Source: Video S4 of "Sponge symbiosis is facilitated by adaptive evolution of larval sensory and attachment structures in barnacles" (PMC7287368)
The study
The authors reared larvae of sponge-associated barnacles to the cyprid, the last larval stage, whose job is to find a site and settle. They compared cyprid antennules (paired, extendable appendages used for walking, sensing and attaching), host sponge surfaces and barnacle phylogeny, and filmed larvae of two species with their host sponges.

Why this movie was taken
It is the settlement and metamorphosis record for one of the two species, Euacasta dofleini; a companion movie covers Membranobalanus brachialis. Living, laboratory-reared animals are filmed on the host sponge in culture. No genetic change, drug treatment or fluorescent marker is described; colours are those of the lit specimen and sponge. Single view inside black borders; a printed label with an arrow marks the antennule in the first frame. Many frames are repeats. No clock or scale bar is visible in the two frames checked; frame interval, magnification and whether one individual is shown throughout are not known. The paper follows this species over several days.

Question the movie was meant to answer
How does the larva behave on the sponge, how do its form and its position relative to the sponge surface change, if at all, and when?

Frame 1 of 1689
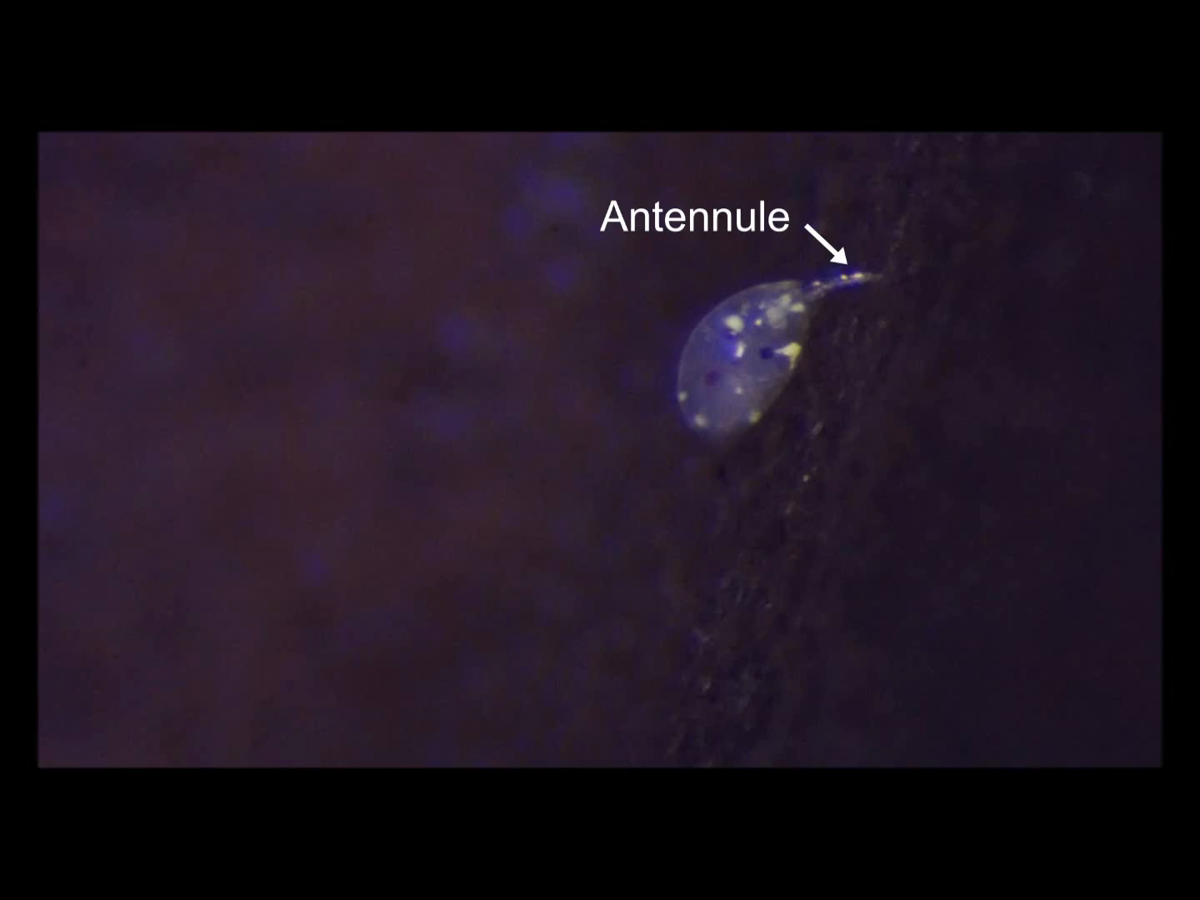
The cyprid is a non-feeding larva with one task: to choose a permanent site. Its bivalved carapace encloses the eyes, six pairs of swimming limbs, stored lipid and cement glands. From the front extend two antennules, muscular and jointed, whose attachment discs in other barnacles walk over a surface, taste and feel it, and hold on by temporary adhesion. Once a cyprid commits, permanent cement is released through the antennules and it metamorphoses into a juvenile. Here the substrate is living tissue: a sponge with a soft, cell-covered surface that can regrow and carries its own chemistry. The movie asks how the larva deals with that surface, and whether its form and its position relative to the sponge change.

At this moment the larva is still a cyprid, lying outside the sponge. Its smooth, translucent carapace is intact, and the labelled antennule stretches from its front end to the sponge margin, so the animal is in reach of, and probably gripping, its host. A single frame cannot separate testing the surface from anchorage, or show whether the tip has entered the tissue. The dark spot toward the front is probably a compound eye; the fainter spot farther back is not placed like one and I cannot identify it. The bright bodies may be lipid or reflective pigment.

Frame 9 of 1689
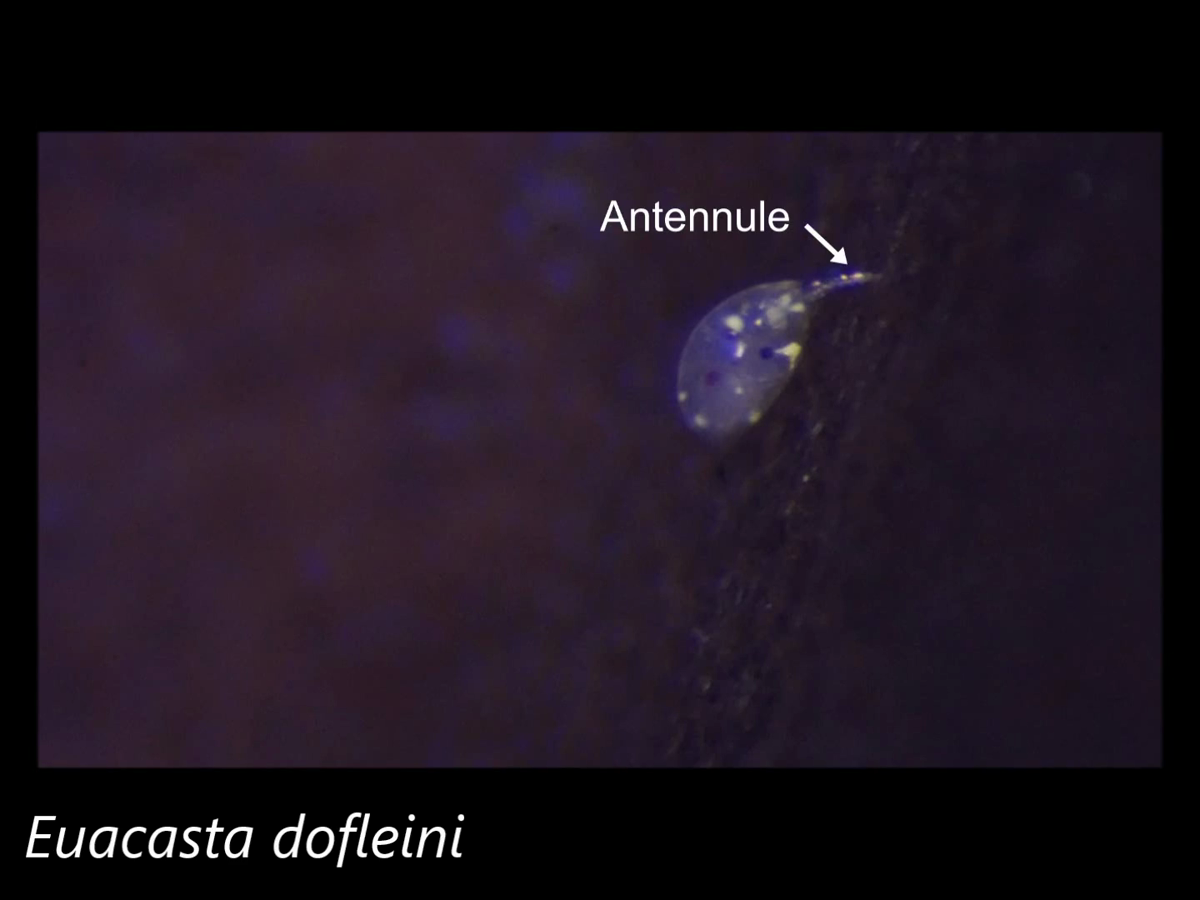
The cyprid has not visibly changed: its carapace is still closed, its antennule still extends to the same point on the sponge margin, and neither the body nor the sponge surface has shifted. The added caption only confirms that this is *Euacasta dofleini*.

This stillness says little about attachment. A cyprid held by temporary adhesion and one already fixed by cement could look identical over so few frames, and because the movie contains many repeated frames, the image may simply be held while the label is read. The useful test is still to come: if the antennule lets go and reaches elsewhere, the larva is exploring; if its tip stays put while the body swings or is drawn toward the sponge, the antennule is acting as an anchor.

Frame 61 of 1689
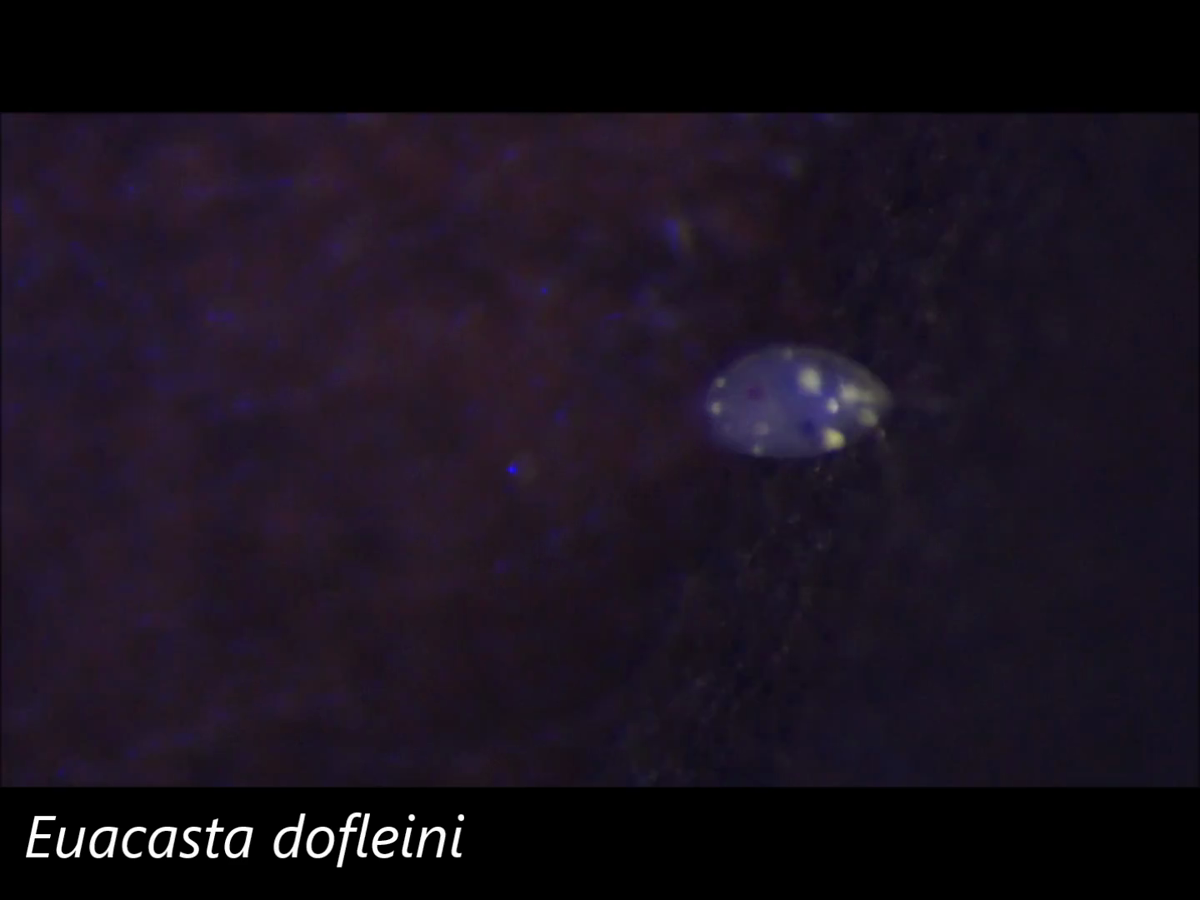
The larva is a free-form cyprid working at the sponge surface, with its front end facing the sponge. Its carapace is closed, one dark frontal spot, probably a compound eye, lies beside the bright bodies clustered toward the front, and the fainter rear spot is retained, so metamorphosis has not visibly begun. The labelled opening was a held title still, so its stillness said nothing about attachment, and it need not come just before this live view. The difference in pose between the two should not be read as a turn.

The front tip lies right at the sponge margin, with only a faint streak ahead of it, probably an antennule partly out of focus and reaching over the tissue. In other barnacles a cyprid walks by stepping its two antennules alternately, so one tip can hold while the other reaches; this single pose cannot show which is happening. The similar internal pattern suggests the same individual without proving it. Penetration cannot be judged yet.

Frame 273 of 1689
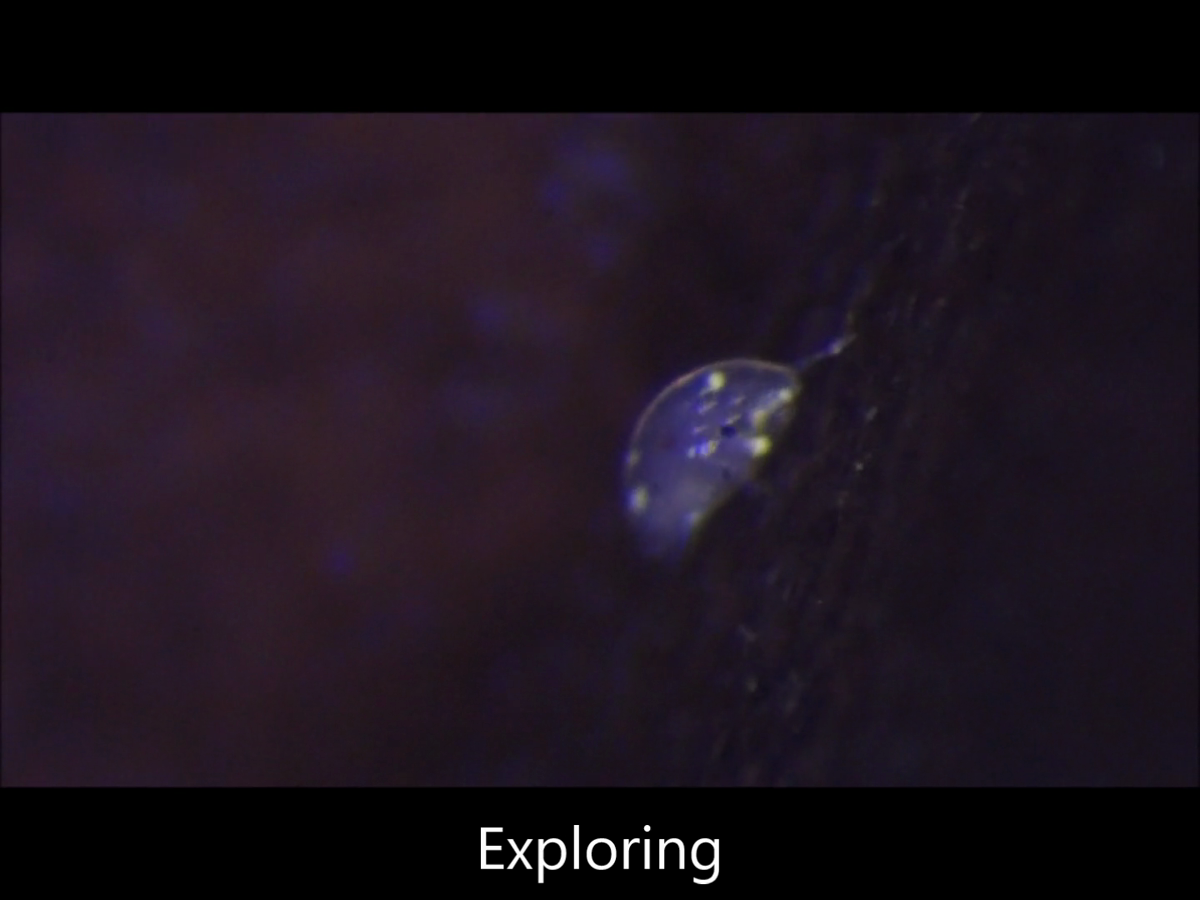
The cyprid is exploring the sponge by holding, swinging and stepping, as the caption says, and has not committed to a site. At first it faces the margin and hardly moves, with a faint antennule reaching ahead. It then lifts and swings its body sharply around that contact: the front tips down toward the margin while the antennule tip stays at almost the same sponge point. At once it swings about a right angle the other way and puts an antennule down at a new point more than half a body length along. After this fast sequence it lies along the margin, straighter ventral edge toward the sponge and domed back away. An antennule is then repeatedly lost and seen again, and the later sharp view of a slender, jointed limb owes much to refocusing.

The sponge stays still during the swing and step, so the larva's own muscles drive them. A held point followed by release and a new contact is direct evidence for reversible grip, like the temporary adhesion by antennular discs known in other cyprids, and it rules out permanent cementing at the first point. The carapace form is unchanged, so there is no sign of metamorphosis, and contact looks superficial.

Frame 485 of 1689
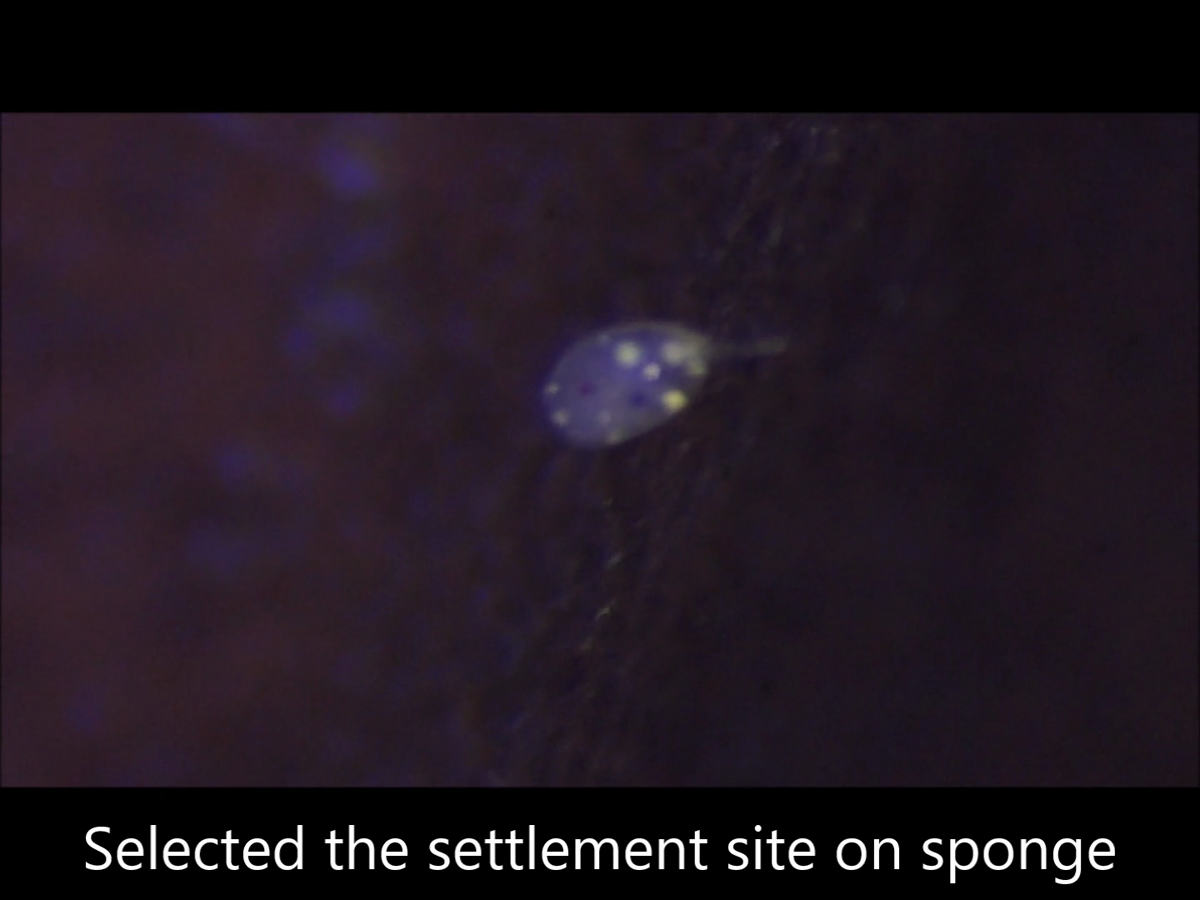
The cyprid is still stepping across the sponge, and it steps again even after the caption says it has selected its site. Twice the same sequence runs. The front tip first keeps one point on the sponge; the body is then drawn quickly up to the margin, so that the antennule shortens and is lost from view; then an antennule reaches out to a new point about half a body length away. The first step carries the larva along the margin, into the pose used for the labelled title view. It holds that point while the body rocks and rolls. The second step comes soon after the caption changes, turns the front end more squarely toward the sponge, and leaves the antennule crossing the margin as a straight rod.

Pulling in, releasing and re-aiming fits antennular muscles working against temporary adhesion, with sensory testing at each contact. In the fire-coral barnacle, close searching gives way to inspection, in which antennules repeatedly attach and detach and pull the body down to the spot (PMC9254672). The site named by the caption was therefore not yet fixed by cement. Streaked bright bodies come from jolts of the whole view, so they are not muscle twitches. Whether the antennule lies over or has entered the sponge is unresolved, and the carapace is intact.

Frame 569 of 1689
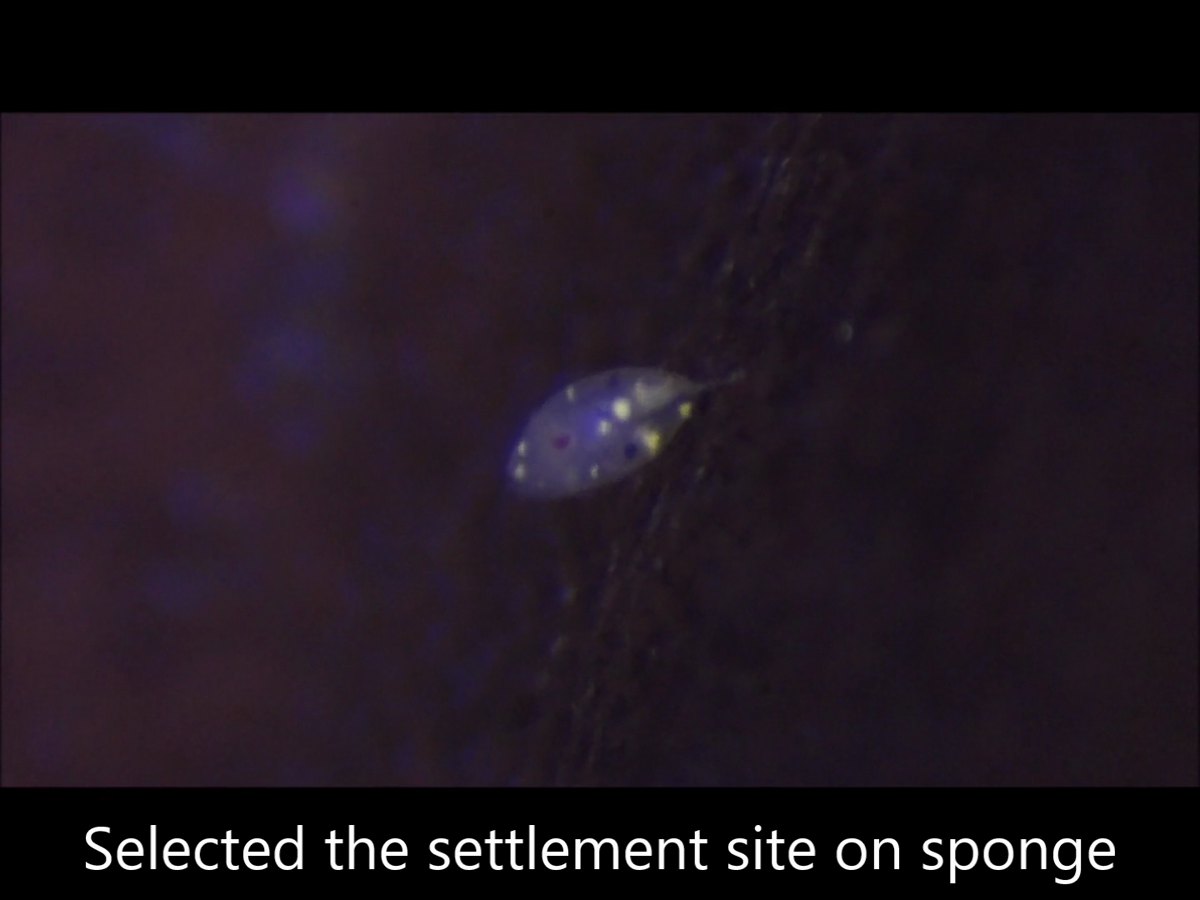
The cyprid has stopped roaming and holds one stance on its antennule, which now behaves like an anchor. After the antennule briefly faded from view, the body rolled quickly to a narrower, spindle-shaped aspect. The dark, probable compound eyes now lie on either side of the midline, as expected in a dorsal or ventral view. From then on the larva kept this pose with only slight rocking. The whole field drifted, but relative to sponge landmarks the antennule tip ends close to where it started, while the front of the carapace lies nearer to it and less antennule is exposed.

A tip that stays put while the body turns around it favours pivoting on a held contact over stepping to a new site. Partial flexion by antennular muscles would shorten the gap, although foreshortening or entry into tissue could look similar. Release and regrip during the fade is also possible. The carapace remains intact outside the sponge, and neither cement nor penetration is demonstrated.

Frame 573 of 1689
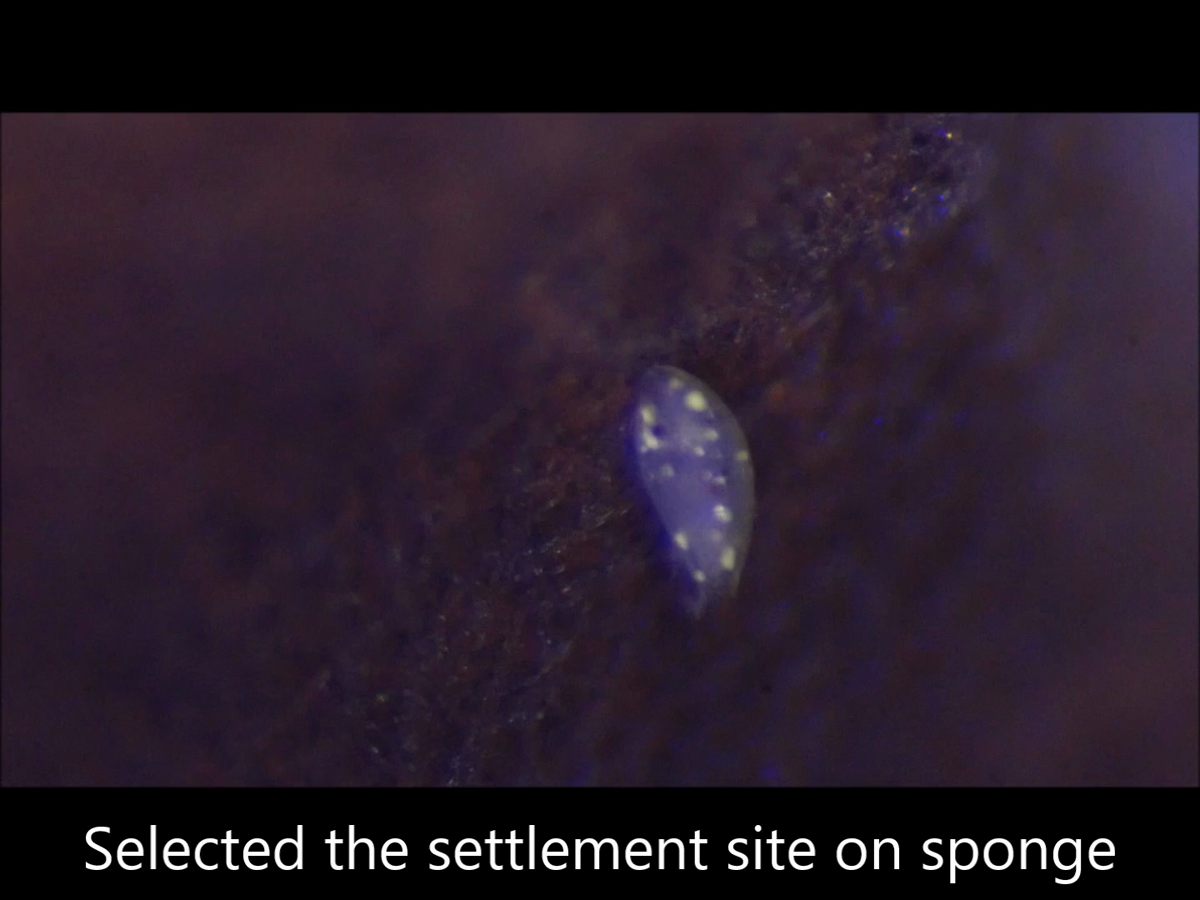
The cyprid now holds its body close against the sponge instead of standing off on an extended antennule. The movie cuts to a new view here, with different sponge landmarks, so the transition was not filmed and its duration is unknown.

The larva is seen roughly from the side, with the front end, marked by a dark eye, near the sponge margin and the tapered rear pointing away. A faint tuft projects from the rear opening of the carapace, probably the tips of the swimming limbs or tail appendages. No antennule shows. Flexion could have drawn the body in, as in the final inspection of other cyprids, but the antennule may also be hidden beneath the carapace, out of focus or inside tissue. The anchor reading from the last stance cannot be carried across the cut, since the larva could have released and walked to this spot. The similar eye and bright-body pattern and unchanged carapace show it is still a cyprid, probably the same one, and still outside the sponge.

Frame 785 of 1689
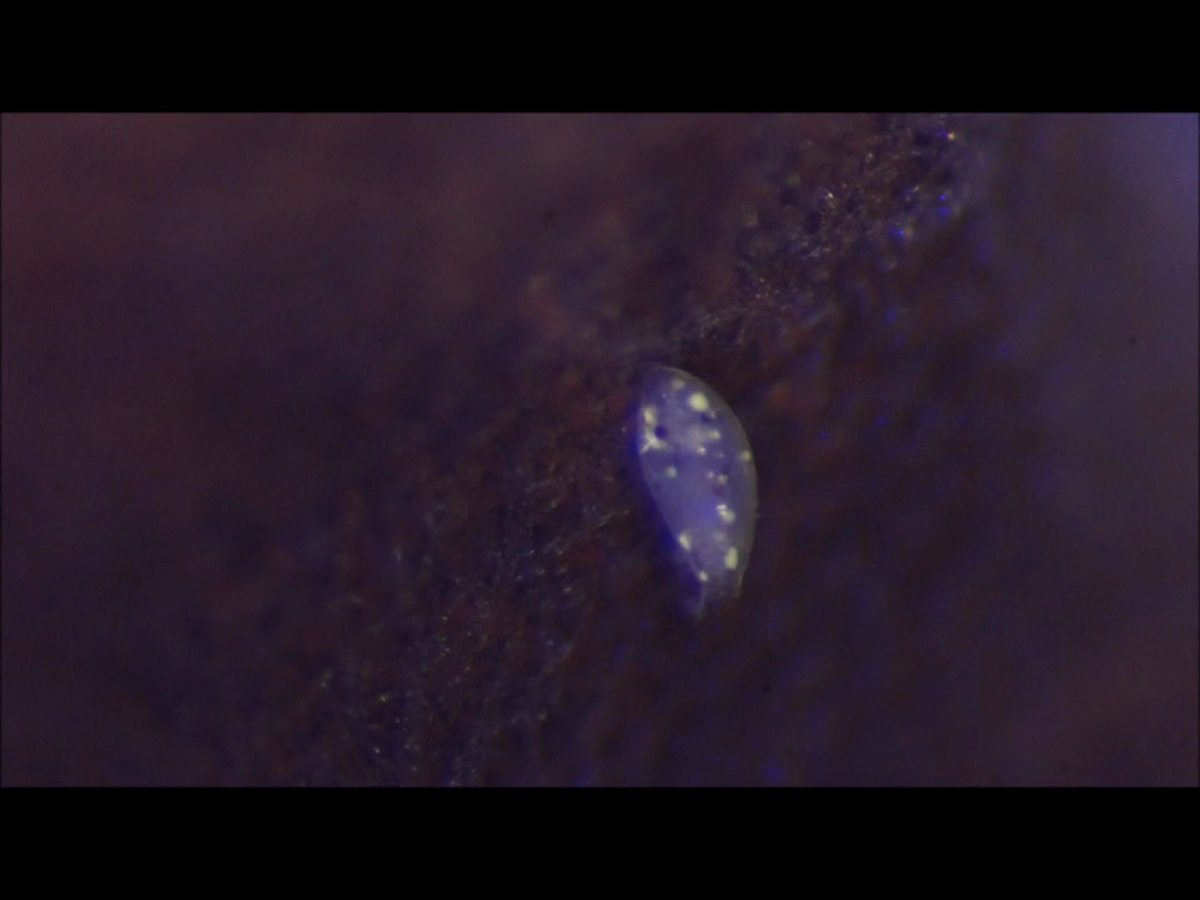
The cyprid has stopped walking but is not at rest: it is held at its front end and swings its rear like a pendulum. Three times the rear moves slowly out from the sponge and then drops back faster, by about 10, 8 and 7% of carapace length. Movement is greatest at the rear, smaller at the eye and least at the front, while the sponge stays still, so the body pivots about a hidden frontal hold. Between and during these swings the rear tuft briefly shoots out to a long fan and is withdrawn at once, most clearly near frames 604, 691 and 706. These are probably kicks of the swimming limbs, so the larval thorax is still at work.

Keeping one hold through this much movement strengthens the case for attachment there, but does not show how. In the fire-coral barnacle, finally settled cyprids sit with the front resting on the host while thoracic contractions jolt the carapace (PMC9254672). In another barnacle, freshly cemented cyprids still move like explorers, and swinging about the attachment point also comes later, as metamorphosis proceeds (PMC3364257). Kicking limbs favour the earlier state here, as a guess. Antennules and cement remain hidden, and the carapace shows no sinking or overgrowth.

